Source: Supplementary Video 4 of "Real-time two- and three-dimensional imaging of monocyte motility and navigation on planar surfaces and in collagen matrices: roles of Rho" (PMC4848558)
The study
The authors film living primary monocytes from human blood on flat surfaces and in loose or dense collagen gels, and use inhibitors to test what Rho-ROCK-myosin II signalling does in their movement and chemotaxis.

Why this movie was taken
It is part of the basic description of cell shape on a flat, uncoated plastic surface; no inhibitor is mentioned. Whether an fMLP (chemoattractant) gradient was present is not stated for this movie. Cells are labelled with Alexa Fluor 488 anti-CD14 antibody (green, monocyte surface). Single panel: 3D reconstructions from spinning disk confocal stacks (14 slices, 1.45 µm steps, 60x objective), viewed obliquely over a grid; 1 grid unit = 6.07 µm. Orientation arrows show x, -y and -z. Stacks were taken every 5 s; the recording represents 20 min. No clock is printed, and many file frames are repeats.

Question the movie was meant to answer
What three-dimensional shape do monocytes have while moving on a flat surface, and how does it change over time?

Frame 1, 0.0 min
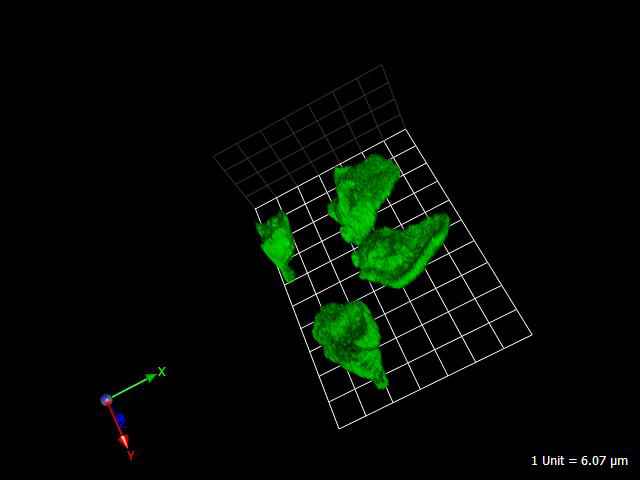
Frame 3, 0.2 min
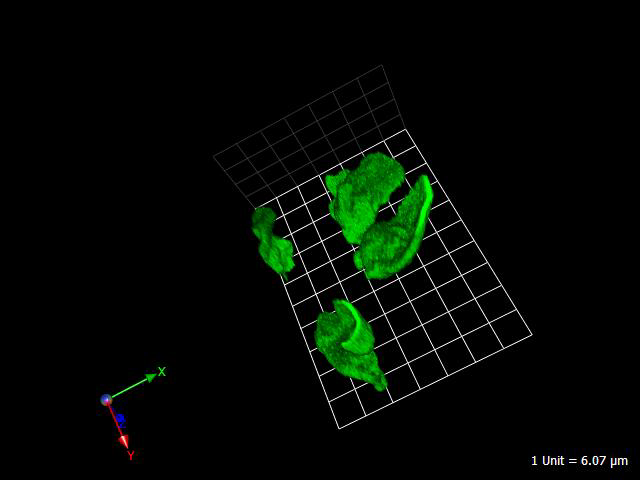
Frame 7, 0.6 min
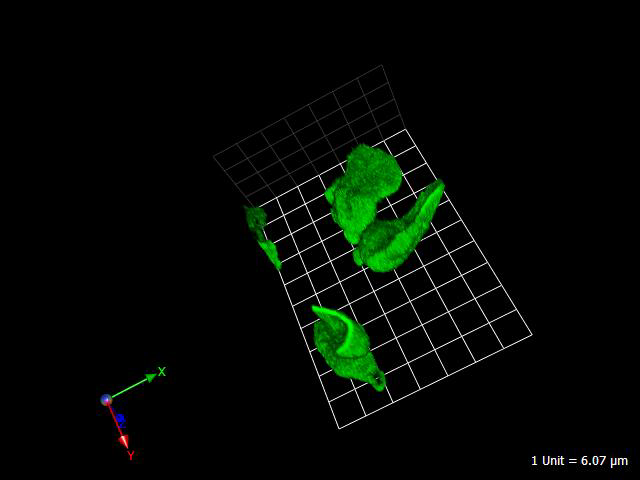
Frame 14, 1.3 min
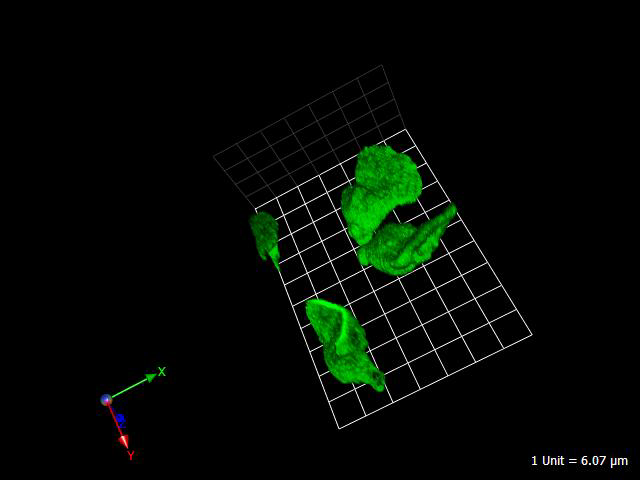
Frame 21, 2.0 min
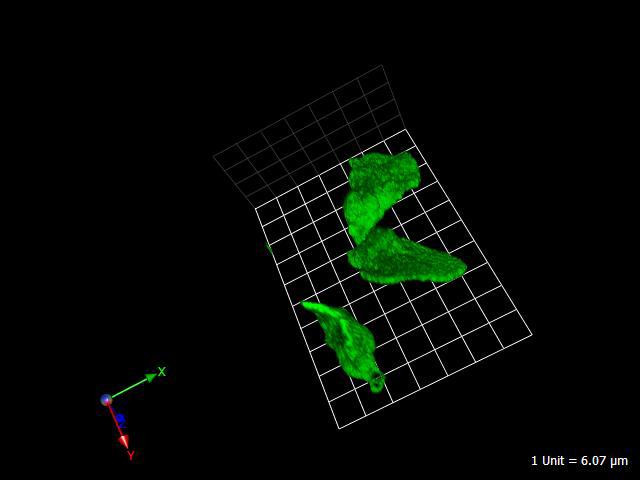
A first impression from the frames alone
The sheet may rise and lie down in a repeated cycle of a few minutes. The notes treat each wall, spike and oval as a separate event, but the whole movie suggests a rhythm. The sheet is edge-on, crested or upright near 0.2, 3.7, 6.3-6.8, 9.1, 13.6-13.9 and 17.5 min. It is broad or laid down near 2.0-2.8, 5.2-5.7, 7.7-8.5, 11.9-12.5 and 16.5 min. Upright states are roughly 2.5-3.5 min apart at first and 3.5-5 min apart later. This could be an excitable or relaxation cycle in which actin growth alternates with adhesion loss and cortical contraction. Oscillating protrusion is known in other cells, but a whole free sheet repeatedly standing up and lying down would be a distinct form of it. One cell with about five irregular cycles cannot exclude random switching.

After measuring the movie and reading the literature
Monocyte sheet changes shape irregularly, without proven rhythm
One human monocyte's broad membrane sheet narrows and widens again several times, but the real spacing is about 35-70 seconds rather than minutes, no regular rhythm can be shown, and only one of four narrowings looks clearly like the sheet standing up rather than shrinking.

What failed comes first. The proposed rhythm was tested in one cell over 265 s and was not found. Sheet height, contact over time and all causes could not be tested, because only rendered views of a surface label are available.

The sheet's repeated change of shape is real, but its clock is wrong. The 200 frames contain 58 different images. Video S3 shows the same cells from above, and Fig. 3C prints 55 s and 75 s on this cell's comma and fan. Those match the 12th and 16th images, 5 s apiece. The movie spans 285 s, although its legend says 20 min, and the proposed intervals of minutes become about 35-70 s. Net speed of the central cell, 4.4 µm/min, agrees with the paper's value of about 4 only on this clock.

Seen from above, the footprint ranges from 118 to 302 µm². It supports three of six 'upright' calls; one is shallow and two are not supported, including an early fan merely seen edge-on by the oblique camera. Of four large falls, only that at 30-55 s halves the footprint while the oblique silhouette stays nearly unchanged, as standing up should. In the other three both views shrink together, so withdrawal or folding is as likely. 'Lying down' is doubtful too: Fig. 3D appears to show this cell at time zero from below, and its broad sheet has almost no marked contact with the surface.

There is no autocorrelation peak over the whole record (p=0.84-0.91 across four thresholds and two runs), nor in oblique area or diameter. A simulated 45 s cycle of the same length would be found in 90% of trials with 20% jitter, but only about half with 40% jitter. One result goes the other way: the first 135 s hint at 40 s (p=0.06-0.11). Two neighbours and one cell of the only independent time-lapse, Video S2, show no significant peak. A sloppy or brief cycle therefore remains possible; a regular one is unlikely in this cell.

The paper already describes leaf-like blades that tilt or rotate towards an orthogonal plane, and illustrates them with this very cell. The nearest outside work finds free-standing sheets lasting about 60 s in HL-60 cells, and randomly started pseudopods in neutrophils. Irregular turnover of a free sheet is my preferred account, by analogy rather than by test. What is new here is small: a corrected clock, and a negative timing test on one cell.

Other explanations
1) Irregular or short-lived excitable cycle of 35-70 s: about 15%. For: 40 s side peak in 0-135 s (p=0.06-0.11); power is only 49-66% at 30-40% jitter. Against: absent over 0-265 s, in 2 of 2 other views or measures of the cell, in 2 of 2 neighbours and in 1 of 1 S2 cell.
2) Several-minute cycle as stated: <2%; contradicted by 2 of 2 informative Fig. 3C time stamps.
3) Camera-angle artefact for the whole effect: <3%, since the footprint from above changes. It does account for 1 of 6 upright calls (0.2 'min').
4) Withdrawal rather than rising: plausible for 3 of 4 falls; not separable from turning edge-on to both views without z-stacks.
5) Neighbour contact as contributor: about 10%. Contact at about 135-160 s and after about 215 s; the 55 s event has no visible contact; around 90-115 s the upper cell is very close.
6) Adhesion loss plus contraction: cannot tell.

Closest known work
Nearest: PMC4848558 (opened; source): same cell, same fan/comma reorientation. Left as new: only the corrected clock and the negative timing test.
PMC5614560 (opened at passages): HL-60 cells build free-standing lamellar pseudopods, lifespan about 60 s; about 75% end by collapse. Different cell type; lifetimes, not repeated tilting of one sheet.
PMC7725310 (opened at passages): pseudopod start is a random first-order event in Dictyostelium, neutrophils similar; different cells, 2D.
PMC4758609 (opened at passages): true cortical actin oscillations in Dictyostelium, about 10-13 s, with a Fourier peak, unlike here.
PMC3096608 (not opened; abstract opening only): pseudopods by a self-generated cycle.

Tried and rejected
Several-minute period (Fig. 3C stamps). Autocorrelation, periodogram, two surrogate types, four thresholds, three shape measures: no peak over 0-265 s; control sine found. Neighbours (2) and one S2 cell: not significant; only the first 66 S2 images were tested because the outline jumps when cells merge. My first wording that the sheet 'flips' or 'swings' several times was narrowed: only 1 of 4 falls shows it clearly. Sheet height from camera fit and from S5: not usable (overlap; cells too small in S5).

